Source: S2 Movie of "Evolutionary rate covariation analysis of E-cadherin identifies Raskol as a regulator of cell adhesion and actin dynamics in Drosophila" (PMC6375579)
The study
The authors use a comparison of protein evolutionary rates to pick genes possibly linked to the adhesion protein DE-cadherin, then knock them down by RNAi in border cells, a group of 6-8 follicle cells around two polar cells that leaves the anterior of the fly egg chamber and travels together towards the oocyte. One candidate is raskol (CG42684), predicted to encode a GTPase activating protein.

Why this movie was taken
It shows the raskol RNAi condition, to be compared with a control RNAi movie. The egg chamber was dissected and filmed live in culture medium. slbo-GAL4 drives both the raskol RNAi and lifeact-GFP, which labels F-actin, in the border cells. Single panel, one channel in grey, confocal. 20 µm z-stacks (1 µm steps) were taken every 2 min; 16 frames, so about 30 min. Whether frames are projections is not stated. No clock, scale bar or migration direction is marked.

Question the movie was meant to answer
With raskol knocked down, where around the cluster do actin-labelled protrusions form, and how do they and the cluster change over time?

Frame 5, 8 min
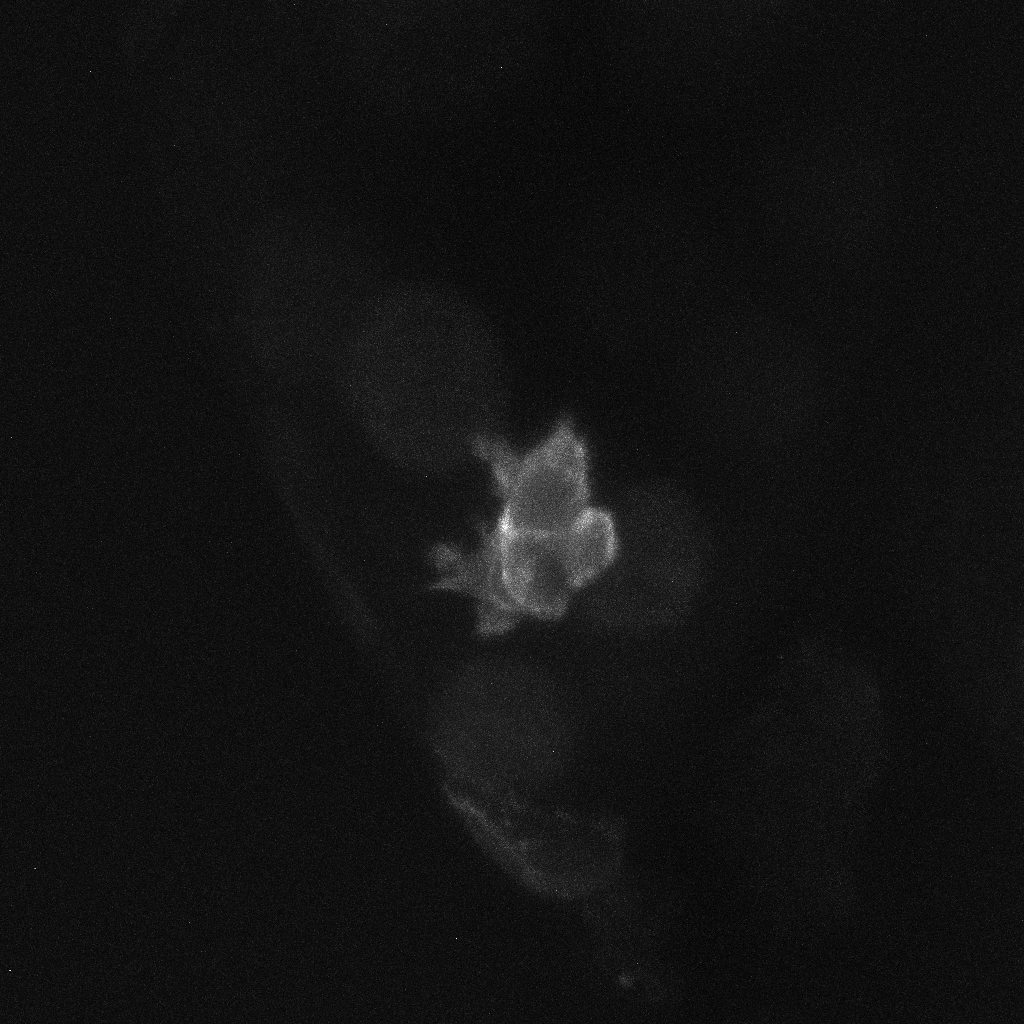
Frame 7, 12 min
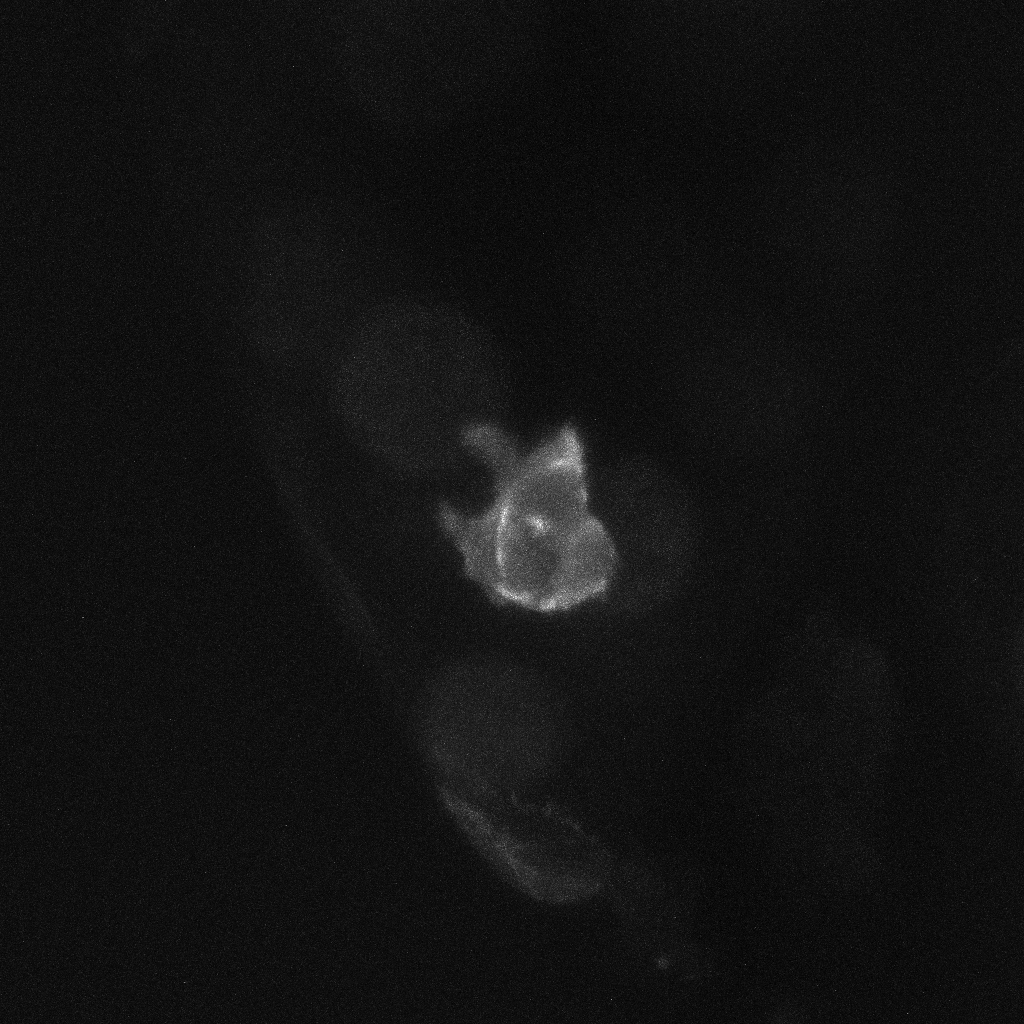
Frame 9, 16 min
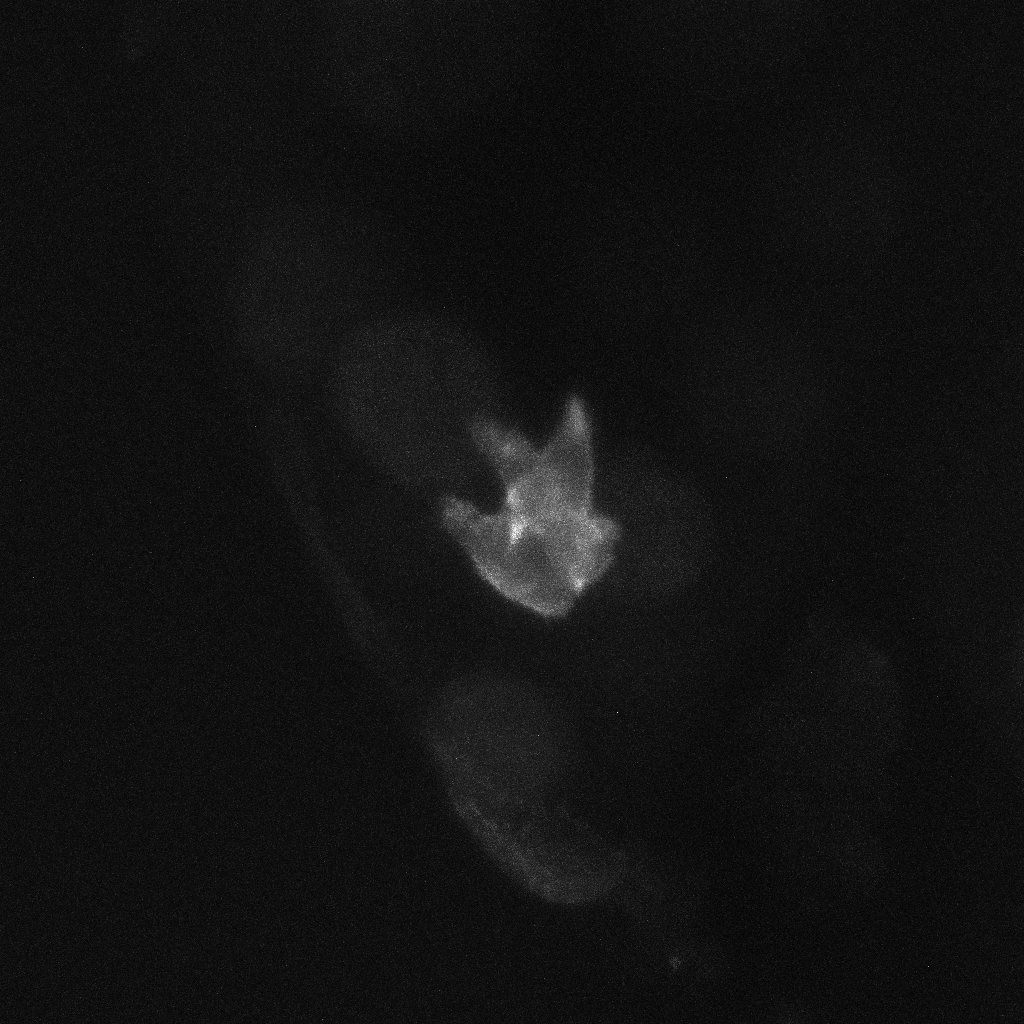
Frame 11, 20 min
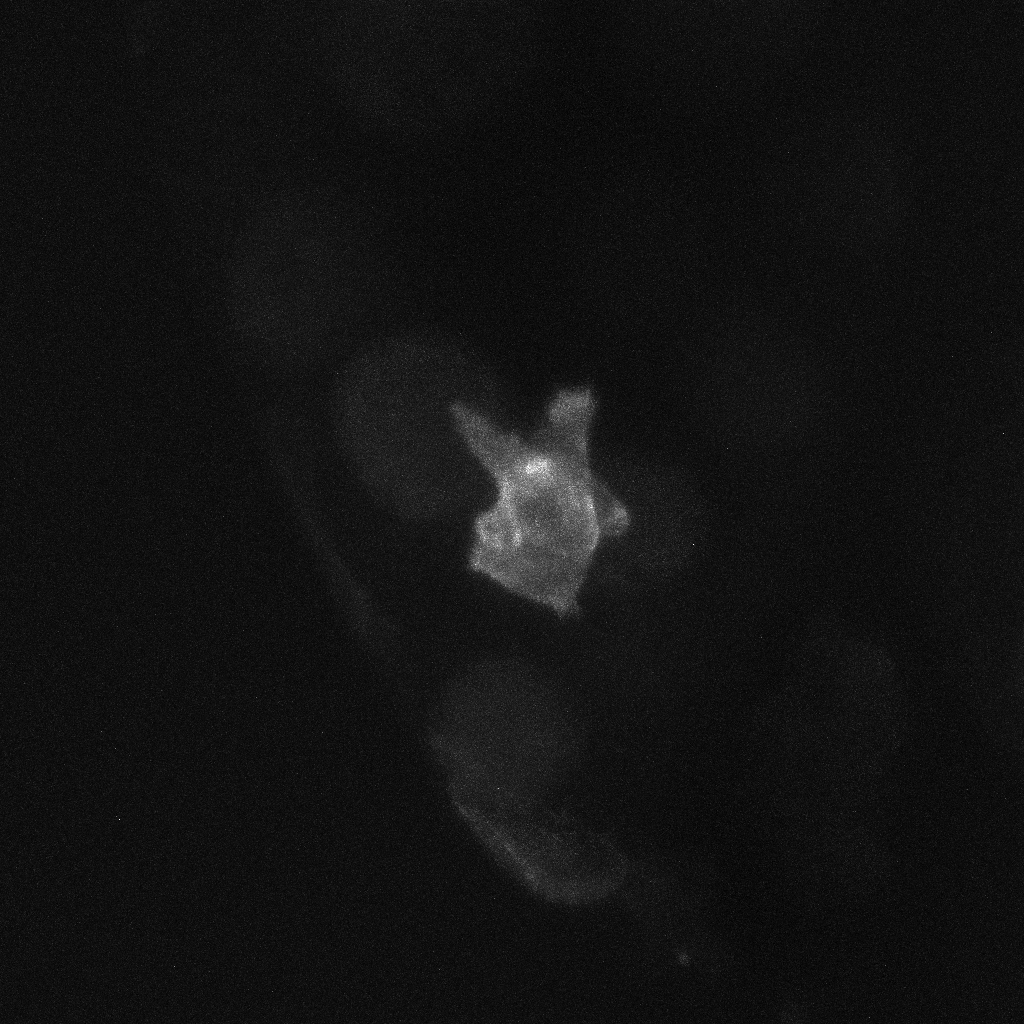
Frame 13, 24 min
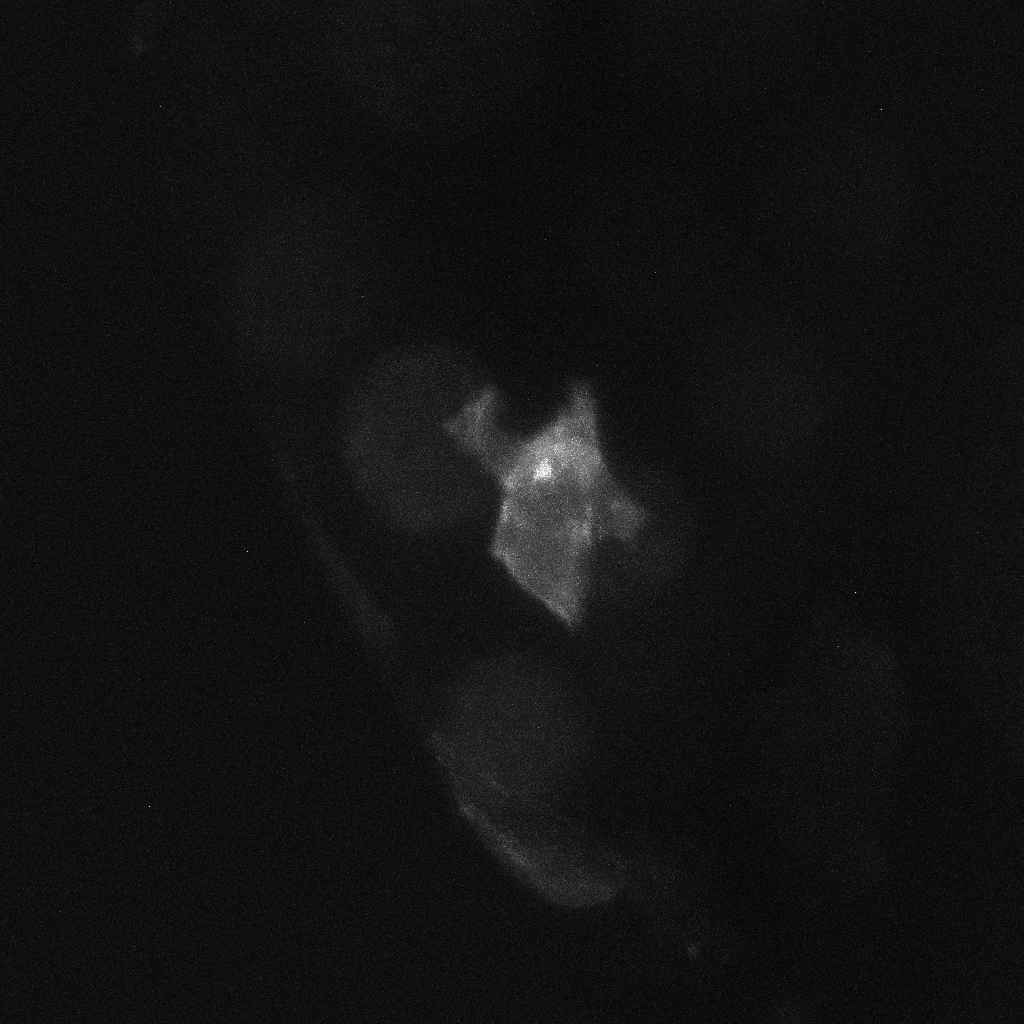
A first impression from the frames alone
The second arm's tip stays within a small area while the body moves past it, so the arm swings from forward to sideways. Seen: from 6 to 30 min the outer end of the second arm stays within a small fraction of a cluster diameter, with swelling and forking, while the body and lead tip move forward. The arm points obliquely forward at first and sideways at 30 min. Inference: the end may be held by adhesion to a nurse cell, so the arm acts as a tether or pivot rather than a failed second leader. Established: border cells use DE-cadherin to grip nurse cells, and this screen selected genes by co-evolution with DE-cadherin, so slow adhesion turnover is an alternative to excess Rac as the reason it persists. The notes treat it mainly as a competitor for the front.

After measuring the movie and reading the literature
Second arm lasts; anchoring is not shown
In one fly border cell cluster with raskol knocked down, a second arm lasts at least 24 minutes and comes to lie more to the side of the cluster's centre, but its end is about as mobile as the cluster itself and nothing in the movie shows that it is anchored.

What this movie cannot show comes first. Whether the arm is anchored to a nurse cell needs labelled nurse membranes, E-cadherin imaging or laser cutting, and none is available. Everything below describes one arm in one cluster.

With raskol knocked down, the cluster carries a leading protrusion and a second arm slanting forward beside a nurse cell nucleus. The first reader proposed that the arm's end stays put while the body moves past, so the arm swings sideways like a tether.

The arm is real and lasts: 13 of 13 frames from 6 to 30 min. Its end does stay in a small area, about 2 µm rms, or 8% of the cluster's diameter. But the body itself spreads no more (17.6 px against 15.1), and until 26 min the end advances with it, 38 px against 33. Measured against two other nurse nuclei, end and body are about equally mobile. A late lag remains: over the last 12 min the end nets 6 px and the body 37 in the image. The rear tip and a right-hand arm are just as still then, and the front tip of the single control movie also holds its place as the body approaches.

The swing is split. Seen from the body's centre, the arm's end drifts steadily from -26 to -50 degrees, and a fixed end fits this somewhat better than one that travels with the body (4.0 against 5.9 degrees). This supports the reader. Yet the arm's own axis starts at -42, ends at -46, and turns forward in between, so the arm does not hinge outward. Cluster elongation could produce the drift.

The flanking nurse nucleus moves 57 px rearward, so relative to it the end slides about 78 px forward. That is against a grip fixed to that cell, though nuclei move inside cells. The paper finds E-cadherin reduced between border cells after raskol knockdown (Fig 4), which does not favour excess adhesion, but the border cell-nurse cell contact was not plotted.

The paper shows this movie as Fig 6I, marks the arm as ectopic, and counts protrusions in eight movies per genotype. Misshapen loss gives similar static multiple protrusions, attributed to weak contractility. What remains new is one unreplicated path of one arm's end; the whole pattern appears in 0 of 3 other movies.

By eye, all six Fig 6I panels labelled 2 min apart match every second movie frame. That conflict over timing should be resolved before any lifetime is quoted.

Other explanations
1. Adhesive tether or pivot on a nurse cell (about 18% as main reason). FOR: bearing drift and better fixed-end fit, late lag, broad end; E-cadherin grip on nurse cells is established. AGAINST: the end advances with the body f4-14, the axis does not swing out, the end moves about 78 px forward relative to the flanking nucleus (nuclei can move inside cells), and raskol RNAi lowers DE-cad at border cell-border cell contacts (Fig 4G; border cell-nurse cell contacts not plotted). Cutting, FRAP and membrane label are missing.
2. Shape change of the cluster (about 50% as contributor): the body centre moves because the front elongates and the rear shifts, so bearing changes without a pivot. FOR: lead nets (+40,-61), axis and bearing disagree. AGAINST: not separately modelled.
3. Tissue rotation, deformation or drift (about 50% as contributor). FOR: landmarks disagree by up to about 57 px. AGAINST: bearing is measured within the cluster and needs no landmark, so translation cannot create it.
4. Slow retraction through weak contractility, as after Misshapen loss (about 30% as contributor). FOR: static multiple protrusions in PMC6718686. AGAINST: the left arm here shrinks away by about f11 (by eye). No myosin signal.
5. Nurse nucleus A displaced by the cluster (about 15%). FOR: it moves 57 px rearward while C and D barely move. AGAINST: the top patch also moves +26.
6. Segmentation artefact: rejected for the arm (under 5%), accepted for the f16 jump of the outermost tip.

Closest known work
PMC6375579 (source, opened): same movie; the arm is counted and marked as ectopic. Left over: the path of its end.
PMC6718686 (Misshapen; passages opened), nearest outside paper: loss gives several prominent protrusions, longer-lived curvature events and 'static protrusions', attributed to cortical stiffness and contractility. Same: persistent multiple border cell protrusions. Differs: gene, clusters stay attached to follicle cells, no arm end followed in the passages read.
PMC5382290 (3D analysis; passages opened): external protrusions drive running and often touch two or more nurse cells; clusters can rotate. Differs: no raskol RNAi, no pivot on a fixed tip in passages read.
PMC11519390 (CYRI; passages opened): a Rac1-WAVE restraint and cohesion defects; no arm pivot in passages read.
PMC9556596: keyword search only, no match.
PMC4118667 (E-cadherin feedback, from memory): not available; a lead only.
What is left as new is one unreplicated description: bearing drift with a late lag.

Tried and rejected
My first draft said there was no gradual swing. The trend test shows a steady drift in bearing from the body centre, so that claim was withdrawn; only the arm's own axis lacks an outward swing. My draft also called the late stay-put phase clearer than it is: against C and D, end and body rms are about equal.
Free-radius nucleus fits failed in some frames, and the C fit failed outright; replaced by fixed radii and patch correlation. Opening disks of 26-32 px gave false late axis angles; redone in a check. Rigid drift correction was rejected because landmarks diverge. Printed output was lost; main and S1 measurements were repeated, S3 and S4 judged by eye only. No splicing or frozen frames seen by eye.

